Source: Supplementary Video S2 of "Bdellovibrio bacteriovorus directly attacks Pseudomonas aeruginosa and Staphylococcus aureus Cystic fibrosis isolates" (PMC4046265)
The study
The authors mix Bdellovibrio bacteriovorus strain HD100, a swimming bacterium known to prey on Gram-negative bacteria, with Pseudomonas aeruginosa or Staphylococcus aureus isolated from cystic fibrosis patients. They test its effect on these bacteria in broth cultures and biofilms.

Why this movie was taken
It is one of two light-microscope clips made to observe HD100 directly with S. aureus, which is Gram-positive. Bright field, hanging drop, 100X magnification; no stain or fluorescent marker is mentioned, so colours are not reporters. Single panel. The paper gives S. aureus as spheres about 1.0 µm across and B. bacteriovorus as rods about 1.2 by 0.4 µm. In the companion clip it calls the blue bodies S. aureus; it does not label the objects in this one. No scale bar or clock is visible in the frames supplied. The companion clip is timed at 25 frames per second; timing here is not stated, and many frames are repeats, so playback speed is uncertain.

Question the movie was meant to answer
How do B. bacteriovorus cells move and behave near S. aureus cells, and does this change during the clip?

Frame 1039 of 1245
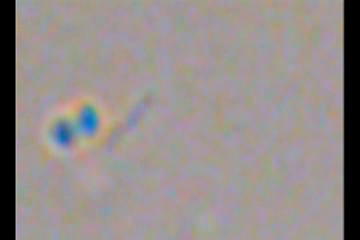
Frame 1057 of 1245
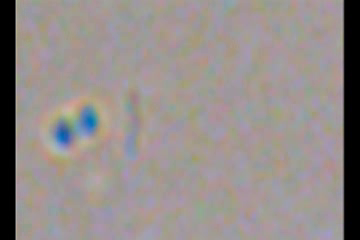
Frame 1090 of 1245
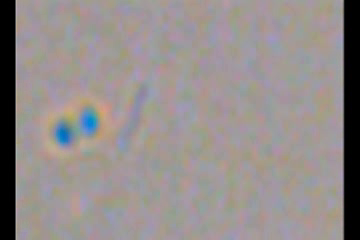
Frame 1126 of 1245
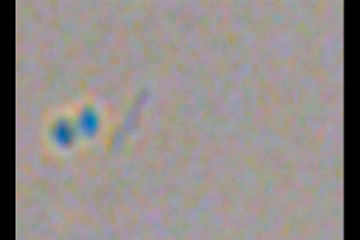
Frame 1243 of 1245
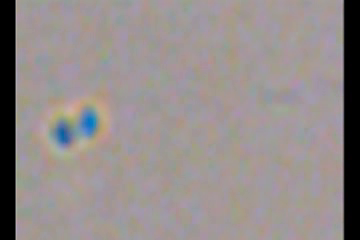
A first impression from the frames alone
A body that looked inert for most of the clip becomes motile and swims away. Seen: after about 40 s of near-stillness (if playback is 25 frames per second) the body makes large turns within three frames and then appears far from the pair, close to the path expected from its own long axis. Notes estimate 15 to 20 µm/s. Known: thermal rotation of a rod about 2 µm long is much slower than these turns, and Bdellovibrio swims with one polar flagellum. Inference: the motor was idle, stalled or mechanically blocked and then produced thrust. Resting residence beside a non-host followed by resumed swimming would mean the coccus did not commit the predator to invasion.

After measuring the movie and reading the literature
Predator lets go of Staphylococcus and swims off
One slender bacterium that had stayed nearly still beside two round Staphylococcus cells first came loose, then turned rapidly in place and left at about the speed of other swimmers in the same clip, which resembles the attach-and-leave behaviour the paper already describes in its companion clip.

What cannot be tested comes first. There is one body in this clip, no view of its flagellum, no clip without cocci, and only every third frame. So why it let go, and what its motor did while still, stay untested.

What is seen is a predator-like rod beside a prey-like coccus that later leaves. Up to frame 1021 it points at the right-hand coccus with its near end at contact distance (257 of 287 frames in 1-860; 31 of 31 in 930-1021) and its angle hardly changes (1.9-2.7 deg rms up to 860). The first reader dated the change to 1192; it starts at 1024. By 1042 the rod stands nearly upright and its end is away from the coccus in 20 of 20 frames to 1099. From 1100 to 1189 it is mostly apart but drifts back, with 2 of 30 frames at contact distance, so release is not a clean single step. From 1192 it turns widely in place (46 deg rms per sample; 7 of 13 steps over 20 deg). It travels only in 1237-1243, about 70 px per three frames. Three of three tracked background swimmers cover 52-80 px, so the departure matches ordinary swimming whatever the playback rate. A substitute swimmer remains possible, because those last images are faint and blended.

A collision was tested as a cause: 1 of 7 clear close passes coincides with a change of angle, and the angle jumped before that swimmer came close. A hold by glass or a tether during 1042-1189 is quite possible, since the mid-point stays put away from the coccus. The thermal argument for active turning is my estimate and depends on a borrowed scale and clock.

The companion clip gives one more attach-and-leave cell, but in another order: swinging first, steadier later, then departure. The paper shows that event in Fig. 2 and reports 185.5 ± 25.7 s attached; Figs 1 and 4 do not show this departure. It cites this clip only as steady. That leaves one small correction: this cell is steady for most of the clip, then moves and leaves. HD100 staying 1-5 min on Gram-positive Bacillus and detaching is also recounted in print, and initial attachment is known to be reversible.

That the coccus failed to commit the predator to invasion fits the paper's report of no bdelloplasts, but one cell cannot show it, and whether it fed first is unknown. The observation is real with corrections, expected, and of low interest.

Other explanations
1) Resident faded or lost focus while another swimmer entered: about 0.1. For: swimmers are common, the last images are faint, blended and sampled every 3rd frame. Against: positions run on from the old site (1234, 1237, 1240), which is then empty.
2) Held by glass or a tether and not only by the coccus: about 0.4 for 1042-1189; compatible with the main reading. For: 40 of 50 frames in that interval have the near end over 30 px from the coccus centre while the mid-point stays near (131-132, 118-124) px. Against: 2 of 30 late frames are back at contact distance; glass not tested.
3) Passive drift or flow: below 0.03. Cocci and a slow out-of-focus disc do not jump.
4) Knocked loose by a passing swimmer: about 0.07. For: a swimmer passes at 1018-1036. Against: 1 of 7 clear passes within 110 px (0 in inverted control) coincides with an angle change over 15 deg, and the angle had already jumped at 1024, before the close pass at 1030.
5) Brownian rod in sped-up playback: about 0.07. It would need roughly tenfold speeding, making swimmers 1-2 µm/s, too slow for this organism; but the clock is not stated, and a shorter true length would lower the factor needed.

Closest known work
Nearest, opened: PMC4046265 (source), same strain and prey, attach then detach in S1 and timed over several pairs. Left as new: only the account of how the S2 cell leaves.
PMC9025206 (opened, passages): recounts Hobley et al. 2006, where HD100 collides with Gram-positive Bacillus subtilis, stays attached 1-5 min and detaches. Same behaviour, other non-host; Hobley itself not opened.
PMC10225642 (review, opened, passages): initial attachment is reversible and becomes irreversible on suitable prey; cells can pause and resume swimming. No S. aureus sequence in the passages read.
PMC6855561 (not opened, search opening only): Pseudomonas attached by its flagellum, many detach; analogue for tethering.
PMC11055950 (not opened, search opening only): B. exovorus feeds attached to prey and proliferates; differs in outcome.

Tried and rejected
First tracker on grey failed in frames 1-860 (blue rod, weak in grey; 32-deg steps were tracker noise); replaced by a red-weighted fit. Pivot fitting was uninformative: best point 0-0.4 px better than the centre. Weak-threshold swimmer detection gave 66 events against 48 inverted, and 16 near passes against 7; only the strict threshold (7 against 0) is used. Bump by a swimmer: tested, 1 of 7, not supported. Clean one-way loss of contact: narrowed, since 2 of 30 late frames are back at contact distance. Turn rate and moment of thrust onset: not measurable with blended, every-third-frame sampling.

